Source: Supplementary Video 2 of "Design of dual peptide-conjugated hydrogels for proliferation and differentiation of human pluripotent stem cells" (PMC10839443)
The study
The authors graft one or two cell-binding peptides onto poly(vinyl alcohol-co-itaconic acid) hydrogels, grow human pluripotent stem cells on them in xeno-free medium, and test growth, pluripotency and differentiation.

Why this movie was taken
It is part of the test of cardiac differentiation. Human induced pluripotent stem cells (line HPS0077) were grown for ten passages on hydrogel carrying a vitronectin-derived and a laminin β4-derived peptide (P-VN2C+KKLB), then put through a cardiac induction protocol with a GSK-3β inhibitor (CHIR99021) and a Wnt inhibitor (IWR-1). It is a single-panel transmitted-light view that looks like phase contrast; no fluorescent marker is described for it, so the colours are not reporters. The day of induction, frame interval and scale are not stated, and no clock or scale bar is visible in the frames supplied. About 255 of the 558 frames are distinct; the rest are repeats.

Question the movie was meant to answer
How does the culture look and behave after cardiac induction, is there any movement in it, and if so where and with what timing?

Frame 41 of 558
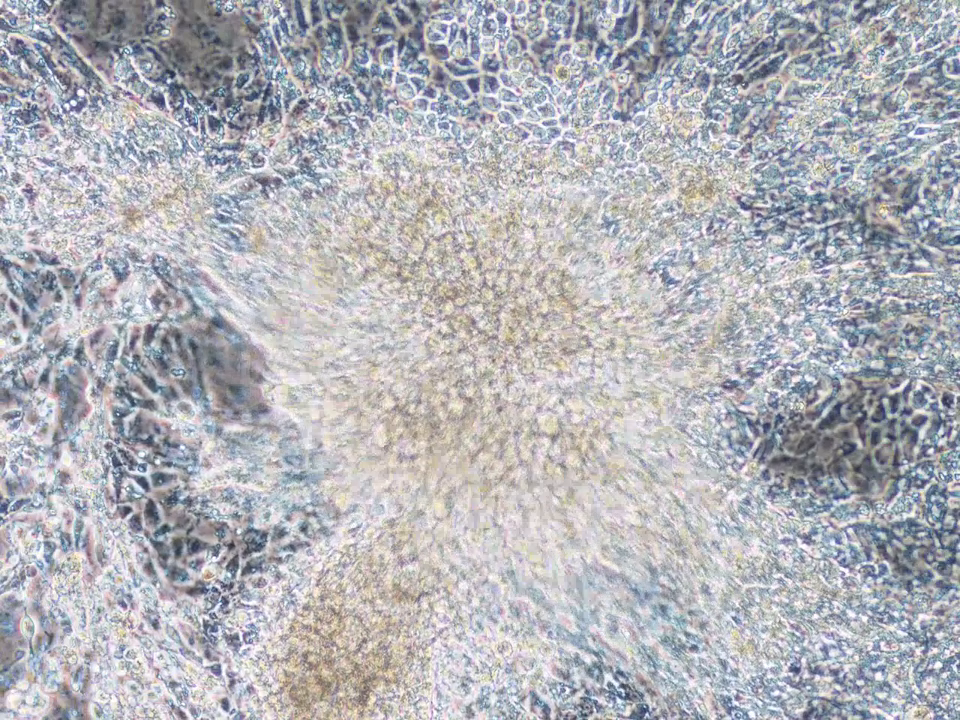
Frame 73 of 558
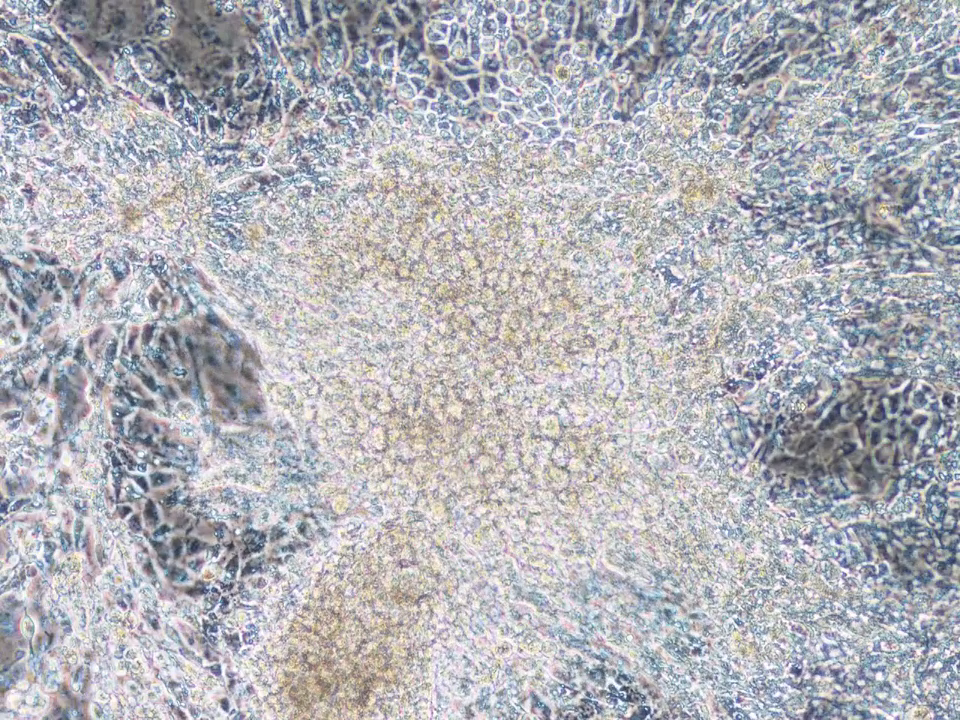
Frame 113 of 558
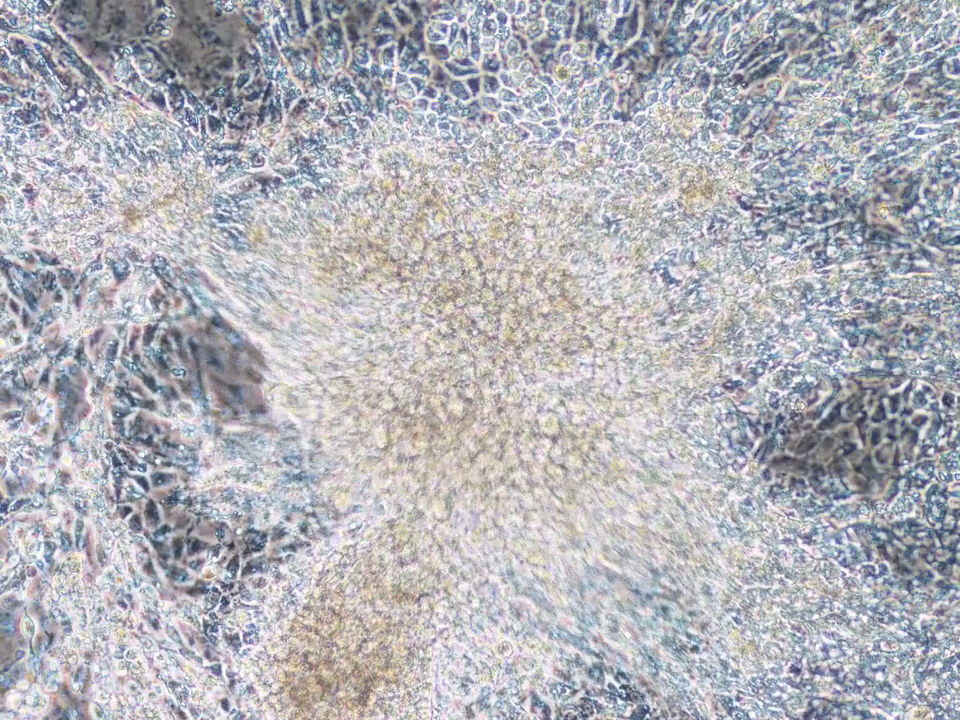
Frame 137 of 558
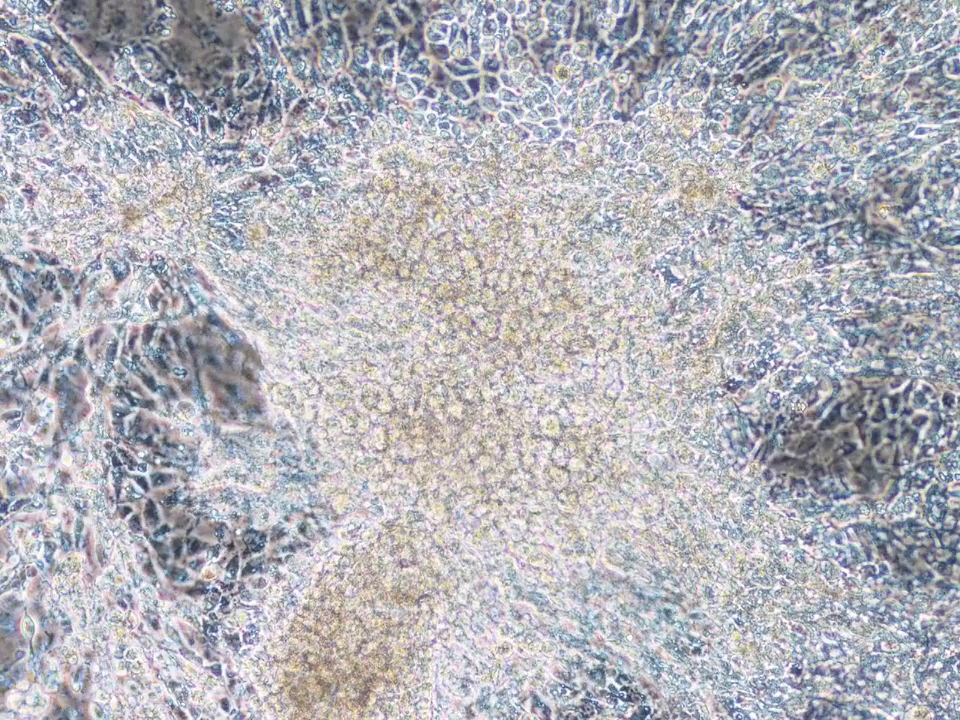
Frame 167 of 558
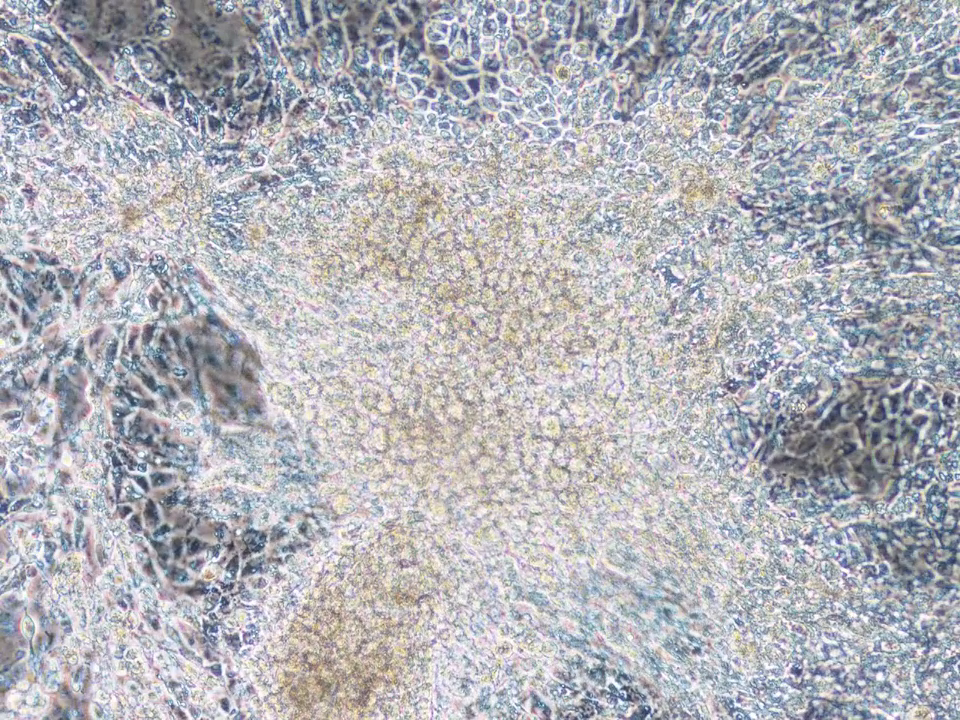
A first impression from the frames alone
Tissue at the field edge moves outward shortly before most beats of the central mass. Frame-by-frame notes record an outward creep of edge cells ahead of the mass, most clearly in seven of the eight beats (for example about frames 24, 95, 161, 235, 379, 456 and 537 before onsets near 28, 97, 168, 240, 383, 460 and 543). The sparse contact sheets cannot confirm it. Outward motion means these cells are being pulled away from the mass, so something beyond the view probably shortens first. In coupled cardiomyocyte sheets excitation spreads from a pacemaker through gap junctions, so the visible mass may be a follower. The lead varies from about 2 to 7 frames. If real, that means variable conduction or a slow pull from a second tissue. Stretch from the outside tissue could even trigger the mass, a mechanical rather than electrical coupling. Repeated frames limit the lead's precision.

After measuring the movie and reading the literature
A neighbouring cell patch contracts before the main mass
In a dish of stem-cell-derived heart cells, a small patch just outside the filmed area shortens and tugs on the edge cells slightly before the big visible mass beats, and the paper's other movie, a wider view of the same spot, shows that patch directly.

What could not be tested comes first: there is no voltage or calcium signal, no cut and no drug, so the cause of the timing is open. There is also only one culture.

Cardiac cultures often beat as several patches joined by quieter tissue, and the patch that catches the eye need not be the one that starts. The first reader thought that cells at the field edge moved outward before the main mass. Tracking finds outward motion of the lower-right corner in 8 of 8 beats, by 0.44-0.71 px, greatest at the frame edge and fading over about 150 px, as if pulled from outside. At equal thresholds of 0.2-0.3 px the corner is earlier than the mass in 6 of 8 beats, tied in 2 and later in none. At 0.05-0.1 px the signs are mixed, probably because the mass still creeps from the previous relaxation. Compression leakage is a poor explanation: control patches of similar amplitude show a median of only 1-5% of their motion early.

The strongest evidence came from the sister movie. Labelled as another hydrogel, it registers onto the main movie as the same field at 2.47-fold lower magnification (correlation 0.49, best null 0.09), a match plain by eye. The wider view shows a small convergence focus about 140 main-movie pixels beyond the edge, level with the moving corner. It moves before the mass in 3 of 3 usable beats, by 1-3 frames at every threshold tried, and never without a mass beat after frame 40. The first beat of that file is uninterpretable. The focus draws tissue mainly from the left and below, so its centre is uncertain, and another spot moves as early in one beat.

So the edge motion is real, and in this culture a patch outside the view shortens first. Variable conduction is not established. Stretch triggering is not excluded but disfavoured: strain at the corner is about 0.4% on average and at most 1.2-1.5% locally, and it fades toward the mass. Ordinary electrical spread, from the patch or from a shared source, is inferred.

The paper reports only that cells beat after day 11; Fig. 8, the graphical abstract and the full supplement contain no motion analysis. The nearest work, PMC7511828, already shows asynchronous contraction in such sheets by label-free motion. This is a new case of a known kind. Two practical points remain: the visible mass should not be assumed to be the pacemaker, and these movies should not be used to compare hydrogels until their labels are checked.

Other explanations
1. Codec or frame-interpolation leak. For: repeated frames and smooth ramps; in mmc2, control patches reach a median 0.03-0.13 (90th percentile 0.19-0.29) of their peak before the mass in the 3 usable beats. Against: the focus reaches 0.56-0.70 there, main controls reach 0.01-0.05, the corner moves opposite to its beat-driven motion, and a second file agrees. Probability 0.04 as the whole explanation; it can blur the lead by 1-2 frames.
2. Relaxation creep of the previous beat. For: it dominates at thresholds <=0.1 px. Against: the corner step is larger, edge-limited, and timed to the next beat. Probability 0.02.
3. The mass pushes the edge outward. Against: amplitude grows away from the mass, and a convergence focus is seen outside. Probability <0.01.
4. Stretch triggers the mass. For: the order is right. Against: corner strain averages about 0.4%, locally 1.2-1.5% at the frame edge, and fades inward, whereas the mass's own beat reaches a divergence of about -0.18. Not excluded; 0.08.
5. A hidden third site drives both with different delays. Not excluded, and not separable here from the patch being the pacemaker.
6. Same electrical time, different electromechanical delay: contraction order can differ from electrical order (PMC7511828). About 0.1.

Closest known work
NEAREST: PMC7511828 (opened). hiPSC-CM sheets by phase-contrast motion vectors with electrode arrays: excitation starts in one region and spreads, contraction order can differ from electrical order, and a region may be passively stretched; conduction 0.19-0.23 m/s. Same: label-free motion showing asynchronous contraction. Differs: a uniform sheet with electrical recording, not two separated patches with the leader outside the frame.
PMC9299844 (opened): in hiPSC-CM monolayers, neighbours with less calcium are stretched by stronger ones (model). Same: active cells stretch neighbours. Differs: force heterogeneity within a monolayer.
PMC3123623 (opened): two cardiomyocytes joined through fibroblasts, with added delay (11 ms through two). Same: delayed coupling across a bridge. Differs: single-cell chip, electrical readout.
PMC4585316 (opened): stem-cell-derived cardiomyocyte strands conduct at 5.5 cm/s. Relevant to delay in immature tissue; murine, paced.
PMC8313529 (abstract opening only): mechanical communication in cardiac spheroids.
LEFT AS NEW: only this instance, in one culture, and that edge displacement in a narrow view betrayed an off-field leader that a wider view then showed.

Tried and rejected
Raw frame differencing: contaminated by codec refreshes. Thresholds <=0.1 px in the main movie: leads mixed in sign, probably diastolic creep. First mmc2 beat: dropped as uninterpretable. My earlier mmc2 lead of 3-4 frames from visual onset: replaced by 1-3 frames at equal thresholds. Variable lead as biology: unproven, since leads of 0-4 frames sit near the sampling limit. mmc2 as an independent hydrogel control: rejected after registration. Conduction velocity: not computed, because scale and frame rate are not stated. Whole-range tracking of the fastest mass motion jitters at peaks and was not used for timing.

